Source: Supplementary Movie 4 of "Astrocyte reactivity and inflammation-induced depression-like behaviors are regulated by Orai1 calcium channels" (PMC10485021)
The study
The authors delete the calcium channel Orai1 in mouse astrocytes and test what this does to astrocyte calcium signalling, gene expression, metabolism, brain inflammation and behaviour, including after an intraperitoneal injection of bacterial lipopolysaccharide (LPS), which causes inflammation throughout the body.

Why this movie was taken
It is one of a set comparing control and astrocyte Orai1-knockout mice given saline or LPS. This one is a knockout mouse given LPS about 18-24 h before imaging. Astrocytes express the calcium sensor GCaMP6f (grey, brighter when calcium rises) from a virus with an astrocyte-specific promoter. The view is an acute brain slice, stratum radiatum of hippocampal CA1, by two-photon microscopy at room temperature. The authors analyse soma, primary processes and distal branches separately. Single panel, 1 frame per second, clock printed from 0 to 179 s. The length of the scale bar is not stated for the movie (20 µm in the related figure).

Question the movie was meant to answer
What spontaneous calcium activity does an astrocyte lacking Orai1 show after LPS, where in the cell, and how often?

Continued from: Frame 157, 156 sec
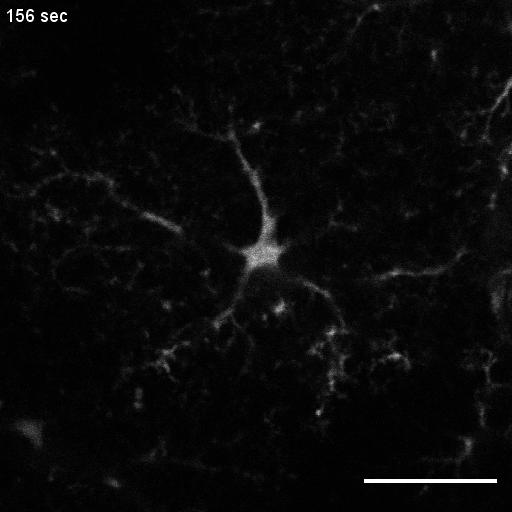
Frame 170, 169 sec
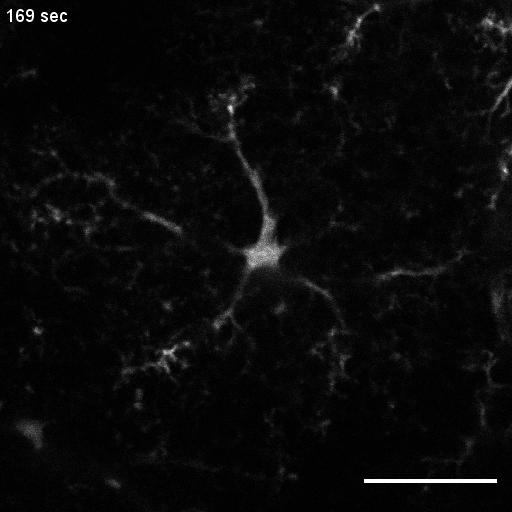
The Orai1-deficient astrocyte now fires the same fine-branch site twice in about 9 s. Beyond the fork of the ascending process, a twig tip and its branchlets are bright at 160 s, subside by 162 s, remain low to 167 s and are bright again at 168-169 s. This site therefore regained releasable calcium quickly, probably by SERCA recapture or non-Orai1 entry. The second event also raises calcium in the twig leading to the fork, but the main shaft and soma do not follow.

Below the soma, the branch point nearest the cell body brightens briefly at 158-159 s. The segment between it and the active twigs stays dim, so this event probably started at the branch point rather than invading from the twigs, which are active again by 160 s. The tuft beneath the soma fades after 160 s, and the lower-right chain after 158 s.

A cluster beneath the upper-left process is bright by 163 s and persists, while the top-edge process and a far upper-right tuft, possibly neighbours', activate by 169 s. The neighbour's soma at the lower-left edge brightens a second time, peaking at 162-163 s, whereas this cell's does not. The thick process to the right stays quiet apart from a slight rise at its outer end at 160 s.

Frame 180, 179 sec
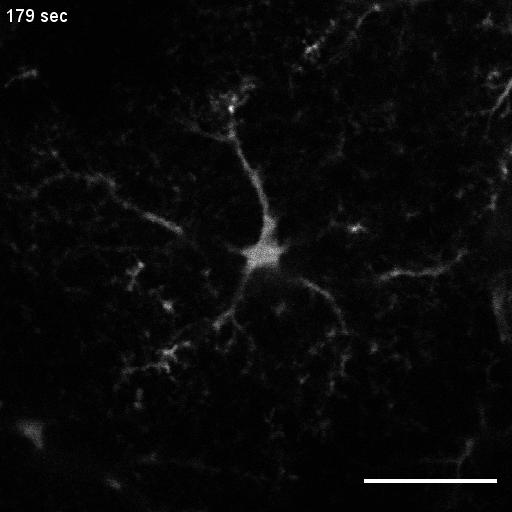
The Orai1-deficient astrocyte fires the twig beyond the fork of its ascending process for the third time in 20 s, after passing the second event inward. As the tip dims, the twig nearer the fork brightens at 171 s and the fork itself at 172 s, then the signal fades without clearly recruiting the shaft. This order suggests successive store release failing at the larger branch. The tip is bright again by 176 s and peaks near 178 s. Peaks near 160, 169 and 178 s suggest rapid recovery at this site, probably by SERCA recapture or non-Orai1 entry.

Elsewhere, a spot left of the soma is bright at 171-173 s and then fades, others nearby and to the right follow separately, and the cluster beneath the upper-left process goes quiet.

The soma shows no transient above about 5% in these three minutes; its signal only drifts down by a quarter, probably bleaching or a small focal shift, though a slow calcium fall is possible. Without Orai1, this cell still starts frequent events in fine branches and sometimes recruits thicker processes; whether they are fewer or weaker than normal after LPS requires the control movie.

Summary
The Orai1-deficient astrocyte signals mainly through separate fine-branch compartments, which raise and clear calcium mostly on their own timing. Twigs below the soma are active in repeated bouts for most of the movie, and branchlets near the lower-right process flare strongly at 35-44, 117-121 and 143-145 s.

Some events recruit larger branches: the ascending shaft at 16-18 s and 86-92 s, more weakly at 101 and 126-128 s; the thick branch below the soma at 51-60 s; the thick process to the right at 72-82, 96-105 and 121-128 s, with its inner end alone at 110-117 s; and the lower-right shaft at 131-134 s. Where an order is visible, fine branches or outer parts often lead and the signal moves inward, but it fades before a distinct somatic rise. The curved left process carries a wave mainly outward at 66-71 s, and its bend and lower arm fire alone at 96-100 s. At about 84-94 s many sites, including probable neighbours, are active together, so a shared drive is possible then.

The likely mechanism is store release that recruits nearby sites, with SERCA and plasma-membrane transporters ending each event. Non-Orai1 entry could trigger or sustain it. The movie does not identify the source.

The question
The movie answers partly. After LPS, this astrocyte shows frequent spontaneous events, mostly in distal branches and less often in primary or other thick processes, with no somatic transient above about 5% in 179 s. Frames at 66 s (bright twigs and tuft, steady soma), 88 s (ascending process bright, soma not) and 129 s (lower-right branchlets) show this distribution. Large-branch events last roughly 3-12 s; branchlet events range from about 2 s to over 30 s.

The soma result stands out beside the set's other movies, whose cells all show somatic changes: two roughly sevenfold transients in Movie 3, brief smaller rises in Movie 2 and slow swings in Movie 1. This soma is much brighter at rest, which could mask a small rise. With one cell per movie and no group labels on the frames, the contrast cannot be assigned to Orai1 loss or LPS. Exact frequency needs traces from defined regions in many cells, some tufts may belong to neighbours, and deletion is not verifiable here.

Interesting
1. Inward signals repeatedly fail before the soma (17, 88 and 172 s). At 88 s the rise shrinks from about fourfold at the fork to a tenth near the soma. Widening cytoplasm may dilute calcium, or release sites may be sparse. In vivo, hippocampal astrocytes also show distal events that fade before the soma, and noradrenaline from the locus coeruleus helps them reach it (PMC11089000). A slice largely lacks that input, so failure need not reflect Orai1 loss. It is fairly certain in this optical plane; the cause is not. Adding noradrenaline, or IP3 uncaging in the shaft with volumetric imaging, in control and knockout cells would test this.

2. Duration and recovery differ by site. The tuft beneath the soma stays high from 52 to about 80 s and fades over the next 10 s or so, while the twig beyond the fork peaks near 160, 169 and 178 s. The tuft further down fires at 41 and again at 113 s. Local triggers or store refilling may set these times. I am moderately sure of the difference. Blocking SERCA, removing external calcium and imaging ER calcium would separate the sources.

3. Two processes contain more than one initiating region. The curved left process starts in its upper arm at 66 s but at its bend at 96 s; the right-hand process starts at its outer end at 96 and 121 s but fires only at its inner end at 110-117 s. Confidence is moderate at 1 s sampling in one plane, and the curved process's link to this soma is not visible. Faster recordings with IP3-receptor mapping, or in IP3R2 knockouts, would test it.

